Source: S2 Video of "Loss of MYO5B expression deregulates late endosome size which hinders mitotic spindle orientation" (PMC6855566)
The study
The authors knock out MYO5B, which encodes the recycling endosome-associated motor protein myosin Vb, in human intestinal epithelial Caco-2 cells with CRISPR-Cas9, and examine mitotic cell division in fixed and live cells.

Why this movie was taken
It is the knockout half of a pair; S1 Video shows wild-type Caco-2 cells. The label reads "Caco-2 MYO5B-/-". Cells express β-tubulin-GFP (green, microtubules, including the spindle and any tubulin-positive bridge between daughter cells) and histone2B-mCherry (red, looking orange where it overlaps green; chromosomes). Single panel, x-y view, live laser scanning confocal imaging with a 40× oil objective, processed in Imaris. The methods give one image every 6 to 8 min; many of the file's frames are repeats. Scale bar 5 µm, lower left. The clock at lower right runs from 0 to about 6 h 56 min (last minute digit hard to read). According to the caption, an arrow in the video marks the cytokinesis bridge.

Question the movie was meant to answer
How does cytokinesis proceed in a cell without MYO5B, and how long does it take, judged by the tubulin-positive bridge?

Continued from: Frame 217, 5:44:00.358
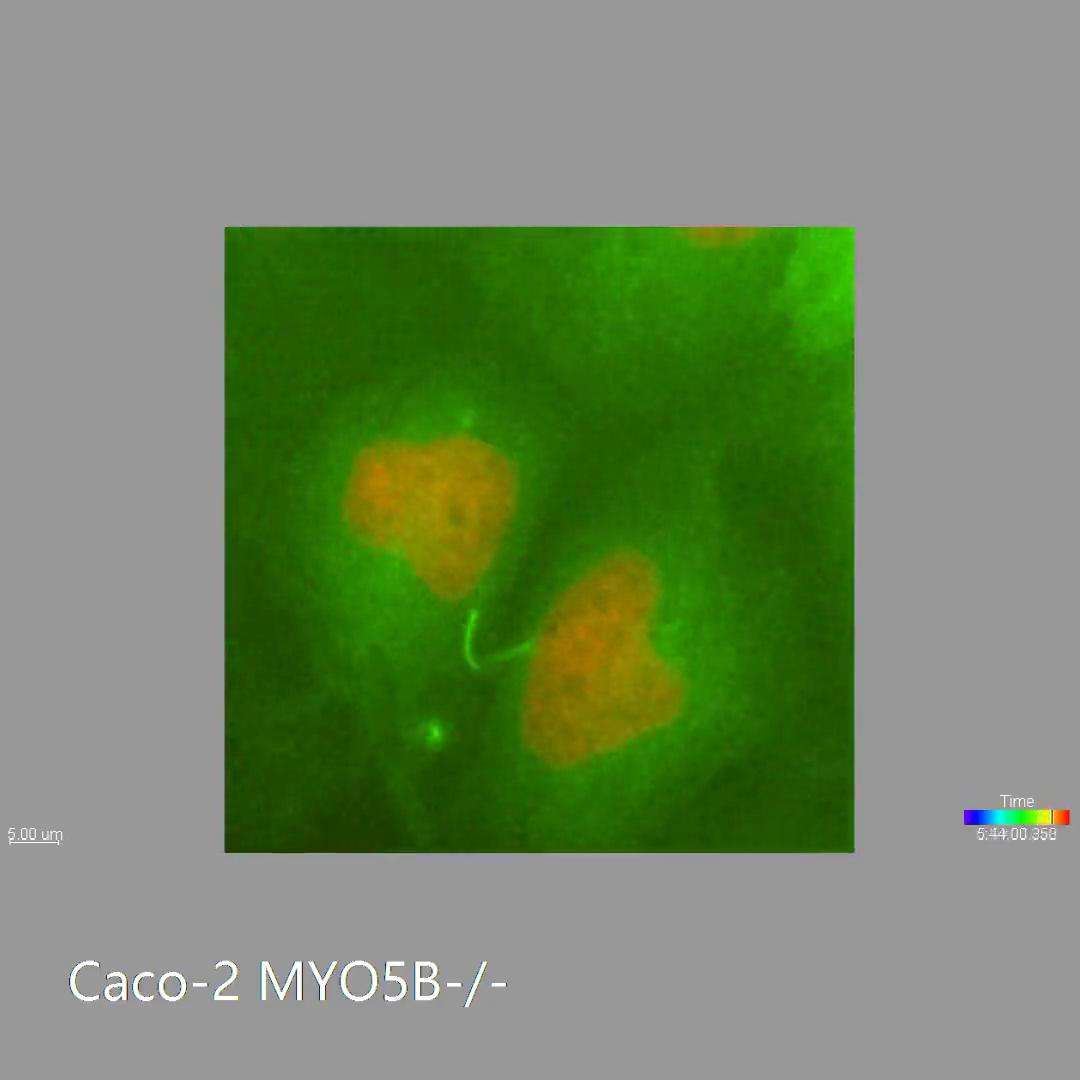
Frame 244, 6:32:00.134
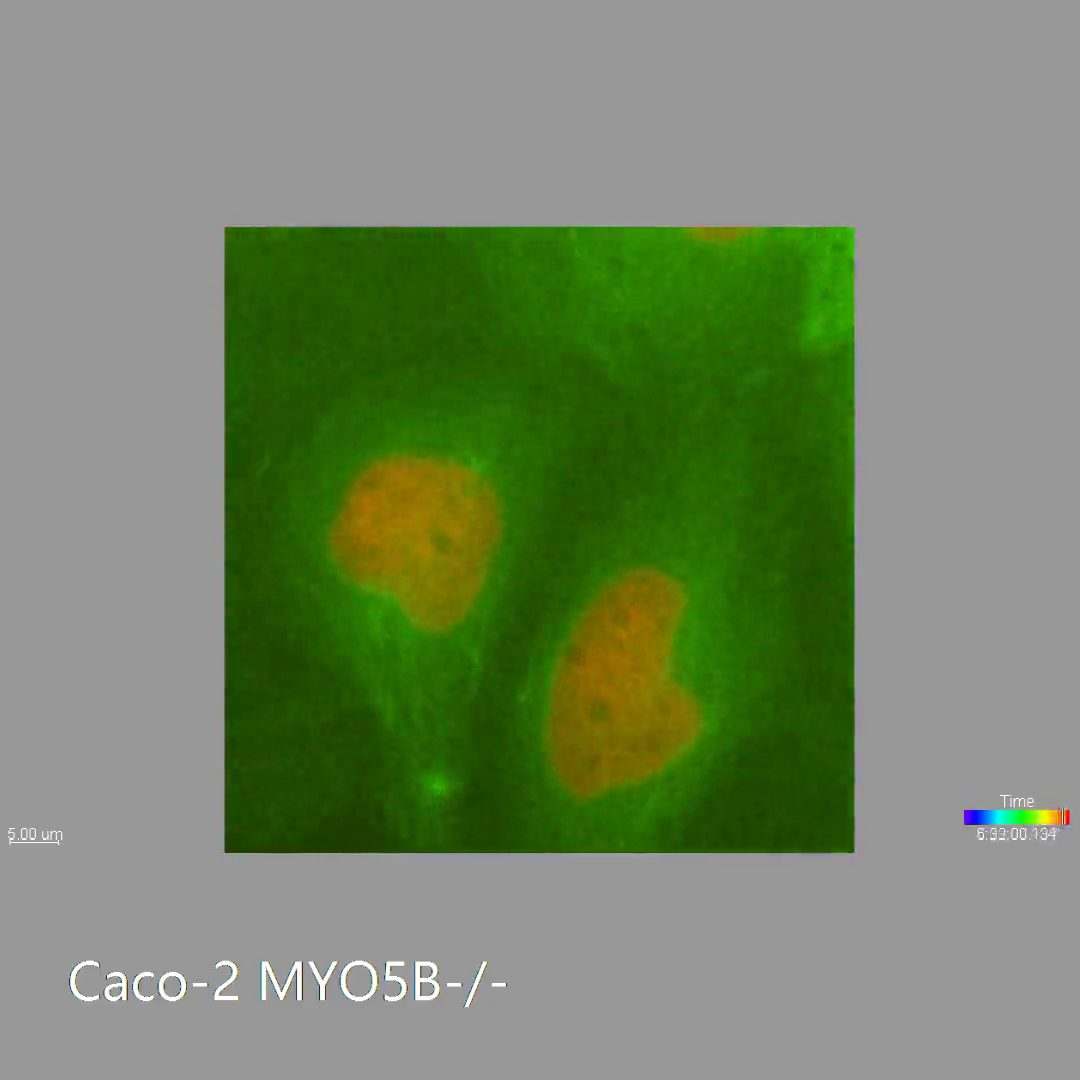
The bridge has lost its microtubules one flank at a time, so the daughters are at or approaching abscission without myosin Vb. The right tubulin-GFP arm was present at 5:44, but by 5:52 only a short stub remained beside the right nucleus, about 4 µm from the left arm's tip. The left arm stayed sharp, which argues against a general focal change, though local tilt is possible. The left arm persisted through 6:08, thinned by 6:16 to 6:24, and is barely detectable at 6:32. This order fits spastin clearing one flank, then the second being cut or depolymerizing. The wild-type companion's bridge also lost one side first. The membrane cuts remain unseen: in HeLa cells the microtubule cut precedes the membrane cut, often by an hour or more (PMC10908825).

From 3:12, the bridge kept both flanks for about 152 to 160 minutes, and some tubulin for about 200, against about 50 and 70 in the wild-type companion. This is consistent with a delay, but one cell of each kind cannot establish it.

The nuclei moved 2 to 3 µm farther apart, with 1.5 µm of it as the right flank vanished, consistent with a released tether. A small spot near the right nucleus at 6:16 to 6:24 could be a midbody remnant or leftover flank tubulin. Interphase microtubules now extend below the left nucleus.

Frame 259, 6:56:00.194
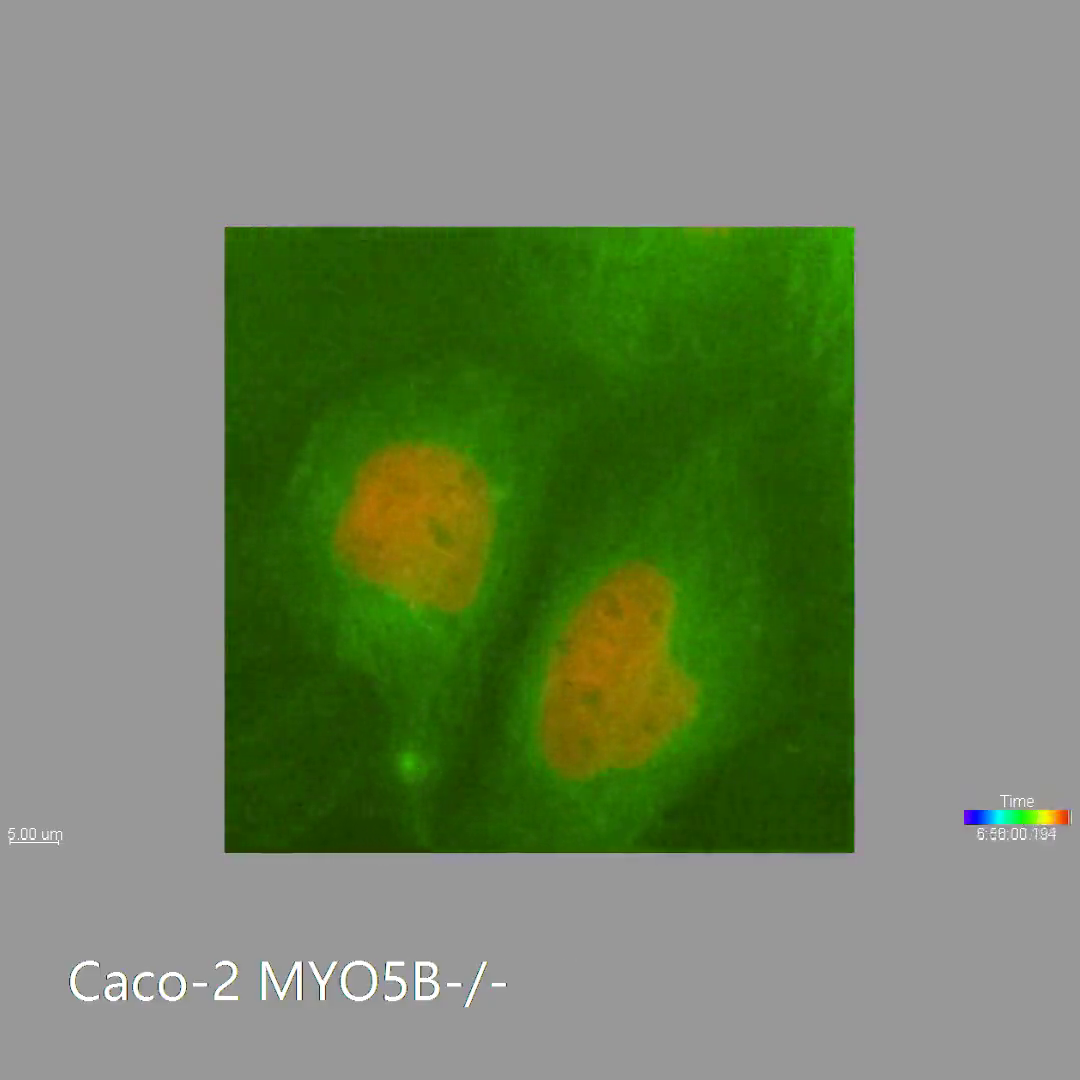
The daughters have settled into early G1 as apparently separate cells, so this cell has probably come close to completing, or has completed, cytokinesis without myosin Vb. The faint tubulin-GFP traces still present between them at 6:32 have gone, and no bridge returns through 6:56. That makes a brief loss of focus less likely, although a thin membrane link emptied of microtubules would be invisible and can outlast them.

The nuclei remain about the same distance apart, 25 to 26 µm, so any release from tension was not followed by further separation here. The left nucleus rounds up as its lower notch flattens, and the right one's notch becomes shallower, probably as the envelope and chromatin relax. Dark, probably nucleolar, regions persist.

The bright spot now lies where the left daughter's tubulin-rich extension tapers, with a faint strand continuing beyond. Strands converge there, but the body was probably already present before mitosis, apart from both spindle poles, and a separate focus sits at the left nucleus's rim. An old midbody remnant therefore fits better than a centrosome.

Tubulin thus persisted in this bridge for roughly 200 minutes, nearly three times as long as in the one wild-type companion cell. This points to slow bridge resolution rather than failed furrowing, but attributing it to myosin Vb loss requires more cells.

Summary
A dividing epithelial cell uses microtubules to separate its chromosomes, an actomyosin ring to furrow, and ESCRT-III to cut the final bridge. Recycling endosomes, which myosin Vb helps move, can supply that bridge. This MYO5B-/- cell probably separated its centrosomes along the nucleus at about 0:48 to 1:04, while still in interphase. It entered prophase by 1:52 and condensed its chromosomes by 2:00, as two asters dented its nucleus. A bipolar spindle stood by 2:08. Congression finished by 2:40, and the sisters separated between 2:56 and 3:04, with no obvious lagging chromosome. A furrow, deeper on one side, gathered the midzone into a nascent bridge by 3:12 and a compact one by 3:20. The daughters rebuilt nuclei while still joined. Both tubulin flanks of the bridge lasted to 5:44. One was reduced to a stub by 5:52, and the other thinned to a trace by 6:32. By 6:56 two early G1 daughters appeared separate, although a bare membrane link cannot be excluded.

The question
This movie answers the question for one cell. Without myosin Vb, the cell furrowed, formed a bridge and emptied it of tubulin; it did not regress into a binucleate cell. Furrowing was fast (3:04 to 3:20), whereas the bridge was long-lived: both flanks lasted about 152 to 160 minutes from 3:12, and some tubulin about 200. In the wild-type companion movie the bridge stayed continuous for only about 50 minutes and left its last one-sided trace at about 70. The compact foci at 3:52 and arms at 5:44 show persistence; 5:52, 6:32 and 6:56 show loss. The slowing therefore falls after ingression, roughly threefold in this pair of cells. Bridge tilting, 6 to 8 minute sampling and unlabelled membrane make the endpoint approximate, and in HeLa cells the membrane is cut well after the microtubules (PMC10908825). Attributing the delay to myosin Vb requires many cells and rescue.

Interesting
1. The spindle turned roughly 160° in one direction between 2:08 and 3:04. The wild-type companion's spindle turned only about 20° in this view, but so did that of another knockout cell (about 25°), so the loss of myosin Vb alone need not explain it. Cortical dynein may fail to anchor this spindle. The rotation is fairly certain, its cause is not. Tracking poles in 3D with LGN/NuMA labelled, in wild-type, knockout and rescued cells, would test this.

2. The bridge lost one tubulin flank at 5:52, well before the other faded, and the nuclei sprang 1.5 µm apart in that step. The wild-type bridge also lost one side first, so this order looks normal even if late. It could mean two separate cuts, releasing the midbody, or one cut followed by depolymerization. Imaging CHMP4B, spastin and a membrane marker would distinguish these, and Rab11 would show whether endosomes arrive late.

3. The daughter nuclei re-formed with hollows facing the former poles, and the right one stayed notched at 6:56. Centrosomal microtubules may mould the soft new envelope. Wild-type daughters were lobed too, so this is not a knockout feature. The shape is clear, the mechanism a guess. Labelling centrin and lamin, and adding nocodazole after anaphase, would test it.

